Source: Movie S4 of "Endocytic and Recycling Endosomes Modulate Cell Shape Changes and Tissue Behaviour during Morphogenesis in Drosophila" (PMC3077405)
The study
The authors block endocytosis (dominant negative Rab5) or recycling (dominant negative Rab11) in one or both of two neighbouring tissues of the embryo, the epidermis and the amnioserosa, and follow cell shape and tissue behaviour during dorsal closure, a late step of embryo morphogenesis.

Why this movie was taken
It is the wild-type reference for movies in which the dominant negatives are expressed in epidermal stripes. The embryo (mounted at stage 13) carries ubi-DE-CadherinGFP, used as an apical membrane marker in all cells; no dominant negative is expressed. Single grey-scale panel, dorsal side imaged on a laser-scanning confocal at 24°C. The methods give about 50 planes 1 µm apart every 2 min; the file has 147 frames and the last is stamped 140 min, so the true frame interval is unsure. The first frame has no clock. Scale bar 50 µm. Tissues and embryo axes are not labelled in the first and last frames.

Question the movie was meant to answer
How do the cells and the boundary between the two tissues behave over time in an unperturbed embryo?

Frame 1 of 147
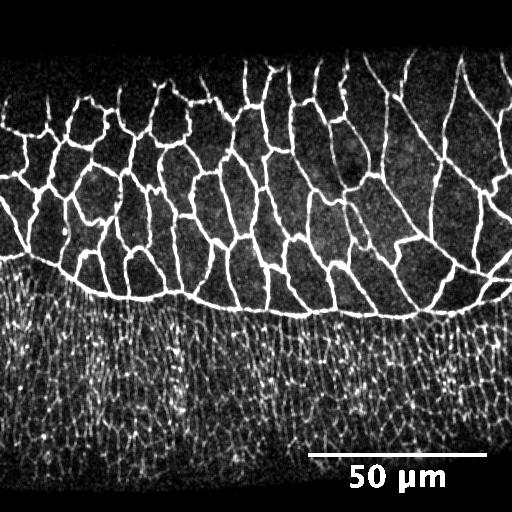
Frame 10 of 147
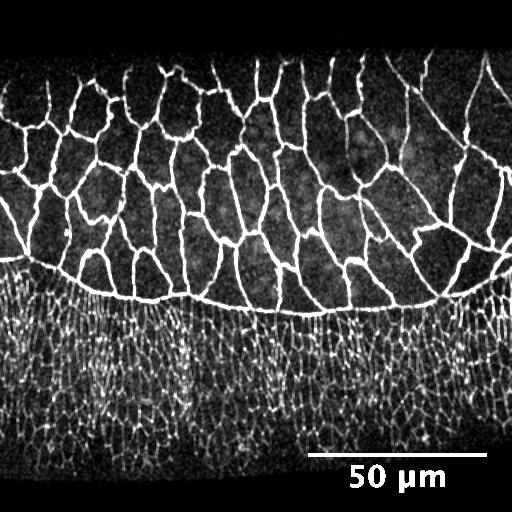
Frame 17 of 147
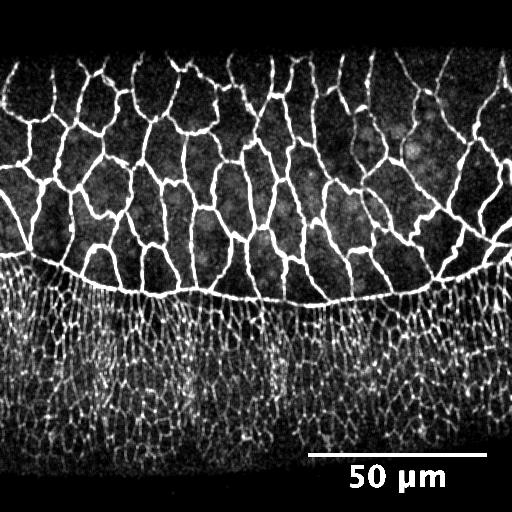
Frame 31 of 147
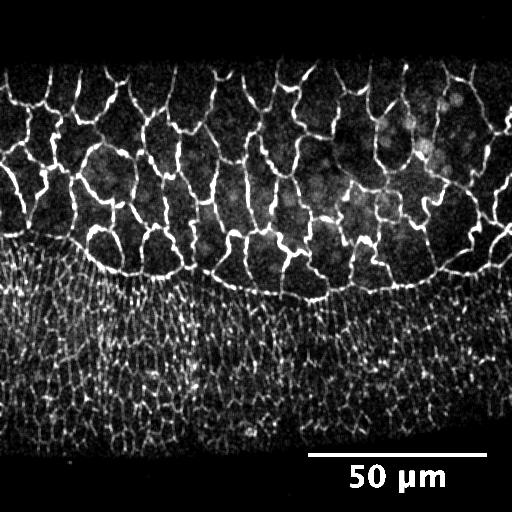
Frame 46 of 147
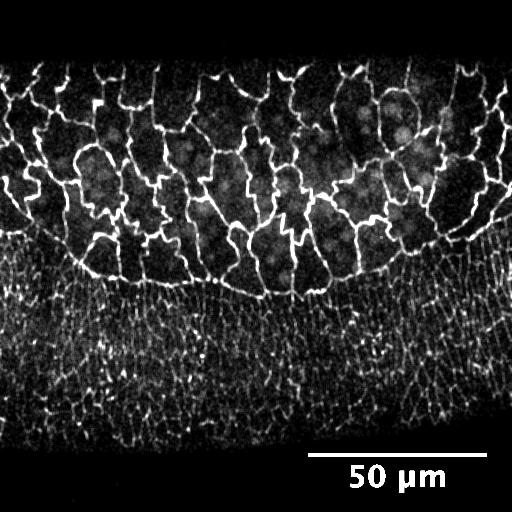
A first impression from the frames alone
Amnioserosa junctions go from mostly smooth to deeply crenulated and back to smooth, ending shorter. Seen: cells start tall with mostly straight sides. Many outlines become zigzag or star-shaped by about frames 38-59, then most are smooth again by about frames 80-88 (a few stay crenulated) on smaller cells. The notes put median outline length at about 59 µm at frame 59, 52 µm at frame 78 and 42 µm at frame 105. Known: amnioserosa junctions are reported to ruffle and to lose length through an endocytosis-dependent process. Inference: tissue tension first falls, so cells shorten faster than junctions and slack builds up; junction is then removed and tension recovers. The rise of slack before its removal would be a switch in the balance between contraction and membrane removal. It is what a Rab5 or Rab11 block should disturb, so it makes a sharper baseline than cell area alone.

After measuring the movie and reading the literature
Wrinkling then straightening of dorsal tissue cell edges
In one normal fly embryo the cells covering the back start with nearly straight edges, become zigzag for about an hour, and straighten again as they shrink, which is what the source paper itself describes, plots and shows.

The observation is real in this embryo. Amnioserosa cells start tall with nearly straight sides, many are zigzag by frames 38-59, and most are smooth, smaller polygons by frames 84-100. The contour-to-hull ratio goes 1.006, 1.042, 1.008 at frames 1, 46 and 100. It rises by more than 0.01 in 7 of 8 tracked cells (5 of 8 under the heaviest smoothing), and contour later falls 17-26% in 6 of 6. Dimming and adding noise to an early frame hardly moves the ratio.

What could not be tested comes first for the mechanism: tension, membrane traffic and 3D length. The first reader proposed that cells shorten faster than junctions. Before the peak, projected area and D/V length show no consistent fall, while contour rises by a median 7.4% from frames 1-7: 8 of 8 cells at light smoothing, 6 of 8 at the heaviest. Measured from frames 18-24, nearer the onset of wrinkling, the rise is not significant (p=0.055) and exceeds 3% in only 4 of 8 cells. The paper's own five wild-type cells lose area before waviness peaks. I therefore hold the addition-first account at only 0.5 and contraction-first at 0.3. Cells moved toward the embryo's upper edge, which should shorten their projected outlines, so tilt is unlikely to create the rise but may explain part of the later loss.

No other opened movie starts early enough to show the initial smooth phase. Straightening repeats in 4 of 5; Rab11 block in the amnioserosa is low from the start, with few cells. My measure missed the known extra waviness of the Rab5 block, so genotypes are not compared.

The finding is not new. The source paper states the sequence, plots it in Figure 5D, and in Figure S1A shows what appears to be this same embryo. It proposes Rab11 addition against Rab5 removal, while Figure S4 (Dynamin block gives no extra undulation) and Figure S3 (membrane folding) show that endocytosis may not be the whole story. PMC6291457 later measured straightness-dependent junction removal.

What is left is a small, projected, single-embryo hint that outline grows before it shrinks. 3D contour lengths in several embryos would decide it. Low score.

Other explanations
1. Contraction outruns junction removal (first reader), about 0.3. For: in the paper's 5 wild-type cells area is already falling from about 70 min while the ratio peaks near 90-100 min; 4 of 8 cells here shorten in D/V by more than 1% and 3 of 8 lose at least 5% of area from fr 18-24. Against: no consistent fall in median area or D/V length before the peak.
2. Constant 3D contour, with slack exposed by tilt change or released stretch, about 0.15. For: projections only, small rise. Against: cells move toward the horizon, which should shorten outlines; 6 of 6 later lose 17-26%, more than the rough model's tilt effect. The model radius is assumed, so not excluded.
3. Brightness, focus or segmentation noise, below 0.03. Against: degradation test, smoothing sweep, folds visible by eye.
4. Excess membrane folded away rather than endocytosed in the straightening phase: not tested here; the paper shows such folds.

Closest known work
Nearest: PMC3077405 (opened, source). Same smooth-wavy-straight sequence, same rise and fall of excess perimeter, and the Rab11 addition/Rab5 removal model. Left as new: only absolute projected contour of 8 cells in one embryo.
PMC6291457 (opened at passages): endocytosis-dependent junction removal matches contraction; ruffled junctions retract more slowly after cutting. Differs: reports near-constant straightness (about 0.95) from about 111 min before late closure, about 0.9 before contraction; no early smooth phase in the passages I read.
PMC3208594 (opened, keyword search found no match) and PMC3997421 (opened, nothing on waviness in the returned passage).
PMC3174941, PMC10775355, PMC9148979: seen in searches only.

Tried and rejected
Brightness decline as cause (rejected). Untracked medians of area and contour: accepted set changes too much. Tracks 24, 28, 40, 56, 76 and 25 not used for the rise; 22 and 58 also dropped for the fall; selection by eye. Untilting as cause of the rise: wrong direction in a rough model. Positive control: S2's known excess waviness was not recovered (1.026 against S1 1.022-1.026), probably because deeply folded cells are filtered out, so genotype differences are not used. S6 has too few accepted cells for a firm absence.

